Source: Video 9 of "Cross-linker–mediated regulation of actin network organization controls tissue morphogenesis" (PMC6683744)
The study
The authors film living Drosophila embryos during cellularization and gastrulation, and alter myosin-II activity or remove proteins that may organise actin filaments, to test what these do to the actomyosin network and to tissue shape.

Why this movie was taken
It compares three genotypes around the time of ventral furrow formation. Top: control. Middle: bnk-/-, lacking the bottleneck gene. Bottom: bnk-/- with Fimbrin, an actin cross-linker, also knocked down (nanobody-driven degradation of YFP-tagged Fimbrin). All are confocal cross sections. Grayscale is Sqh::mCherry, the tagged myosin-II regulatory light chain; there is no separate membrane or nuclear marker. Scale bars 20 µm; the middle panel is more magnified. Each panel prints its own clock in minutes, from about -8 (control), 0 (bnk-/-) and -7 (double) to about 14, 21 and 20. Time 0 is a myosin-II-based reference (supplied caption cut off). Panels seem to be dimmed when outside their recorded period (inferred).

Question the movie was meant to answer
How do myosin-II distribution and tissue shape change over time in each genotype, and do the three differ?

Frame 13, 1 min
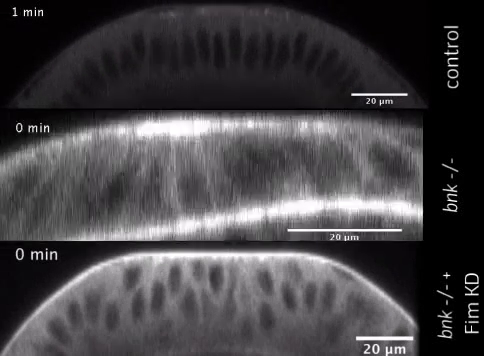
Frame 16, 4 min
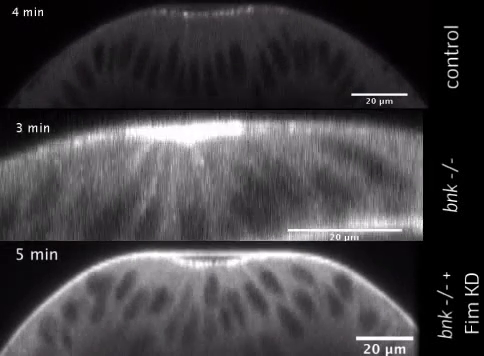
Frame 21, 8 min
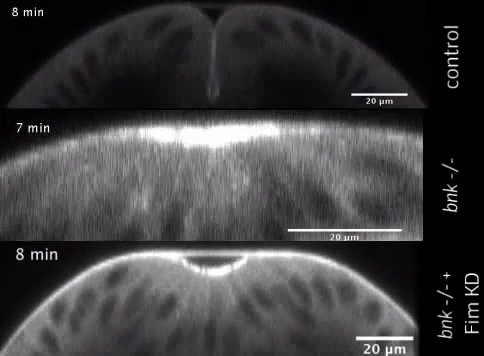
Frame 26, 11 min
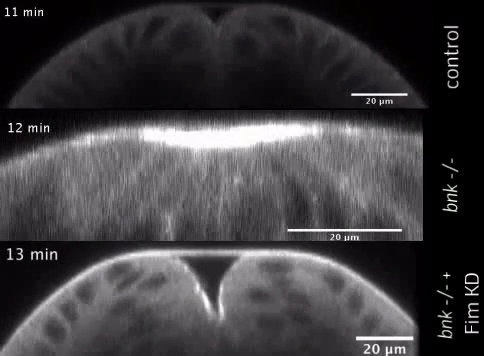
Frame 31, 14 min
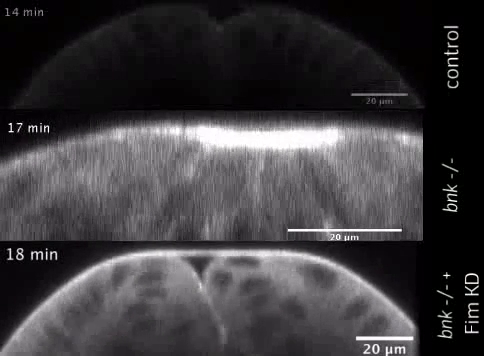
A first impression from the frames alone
A large, persistent apical myosin patch that widens without folding the tissue. Seen: the apical patch grows from about 13 to about 31 µm wide by 12 min and is still present at 21 min, yet the surface sags by no more than about 1 µm. The control and double-deficient embryos bend by 4-5 min. Known: apical myosin normally drives constriction and folding. Inference: recruitment is intact but force is not turned into bending, through a block from prematurely closed bases, high basal or lateral tension, incompressible short cells, or poor coupling of myosin to junctions. The display is saturated, so the amount of myosin and any internal gradient are unknown.

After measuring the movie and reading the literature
Bottleneck mutant gathers apical myosin but doesn't fold
In one fly embryo lacking the bottleneck gene, the motor protein myosin gathers over ventral cells and stays for 21 minutes while the tissue barely dents, which is the failed furrow that the source paper itself reports.

When the fly mesoderm folds inward, ventral cells load their outer (apical) faces with myosin, narrow there, and the sheet bends. The first reader saw a bottleneck mutant do the first step but not the last. What cannot be tested comes first: the patch is half clipped from 3 min, there is no membrane marker, and basal myosin leaves the field by about 5 min. Amount of myosin, apical area and cause are therefore open. The recording is one embryo.

The core holds. A bright apical patch is present in 23 of 23 live frames, to 21 min, with no furrow in this plane. The outline dips at most 1.1 µm; the patch's lower edge bows up to 2.7 µm, thickness included. By contrast the control band is 9.5 µm deep at 7 min and the double mutant's 20 µm at 13 min. My outline test failed to detect the control furrow, so flatness rests mainly on the images and band shape.

The widening is weaker than stated. At strict thresholds width rises from about 10-18 to 26-31 µm, but at 180 only from 26 to 33, and relative to cytoplasm not at all. Mostly, a band already present grows brighter. Control does likewise early at a strict threshold. After 12 min the mutant patch narrows at all six thresholds. It also shifts about 20 µm sideways, largely with the tissue.

The likely cause lies at the cell bases. A myosin sheet sits only 14-17 µm deep when apical myosin appears, and mutant bases constrict too early. Also removing Fimbrin restores folding in 70% of ten embryos, against 11% of nine. Holding myosin at the bases with light blocks furrowing although apical myosin accumulates normally. Against this, bases in the rescued genotype are also nearly closed by 24 µm, so timing rather than final closure would have to matter, and Fimbrin could act apically. Short cell geometry remains a rival.

The paper already reports this: the text, Figure 7K with the same embryo, Figure 7M with counts, and the Figure 8 model; the Discussion proposes basal contractility. Supplementary Figure S5 shows no bottleneck single mutant at gastrulation.

A side note: the 10 µm bars stated for Figure 7J-L disagree with the movie's bars by about 2.4- to 5-fold; cell spacing favours the movie.

Verdict: a real phenotype and the paper's own result, with an overstated widening and an untested mechanism. Low interest.

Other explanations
1. Short or prematurely closed cells (geometry rather than tension): about 35% as a contributor; not separable here. Against: anillin-knockdown embryos lacking basal membranes still fold (PMC11586522, abstract only).
2. Weak or poorly coupled apical contraction: about 15-20%. For: amount is clipped, no junction marker. Against: folding returns when Fimbrin is also removed in 70% of embryos.
3. Widening mainly a threshold effect of rising brightness: about 60% for the widening alone. For: absent at 1.6x cytoplasm and small at 180; control also widens early at a strict threshold. Against: grows at five of six thresholds, and cytoplasm brightness changes between 0 and 3 min. It does not bear on the lack of folding.
4. Furrow outside this plane: under 10%; the tissue rotates and the field is narrow. Against: authors' scoring of nine embryos.
5. Wrong movie scale: unlikely. Fig. 7J-L legend says 10 µm bars, but by the movie bars K is about 24 µm and J and L about 49-50 µm (arithmetic assuming equal framing). One lateral-line spacing of about 6.5 µm is close to 5.75 µm mean spacing in Video 3.

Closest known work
Nearest: PMC6683744, the source (passages and figures read): same embryo, same finding, same proposed cause. Left as new: only a width and sag measurement from one clipped recording.
PMC6276876 (passages read): basal myosin held up by light; apical myosin accumulates normally, apical constriction and furrow fail. Same dissociation, different cause.
PMC8896829 (abstract only): early actomyosin inhibition stops folding; different perturbation.
PMC11586522 (abstract only): anillin knockdown lacks basal membranes yet folds; a counter-case.

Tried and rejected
Outline sag by convex hull: missed the control furrow, so rejected as proof of flatness. Circle-fit curvature as a scale check: uninformative because the surface is flattened. Basal front tracking: limited by crop. My first contrast, 'control narrows while bnk widens': withdrawn as a clean difference, because bnk widening vanishes at 1.6x cytoplasm and control also widens early at 2x. Patch drift as active migration: rejected, tissue moves too. Nuclear depth: not specific to the patch.

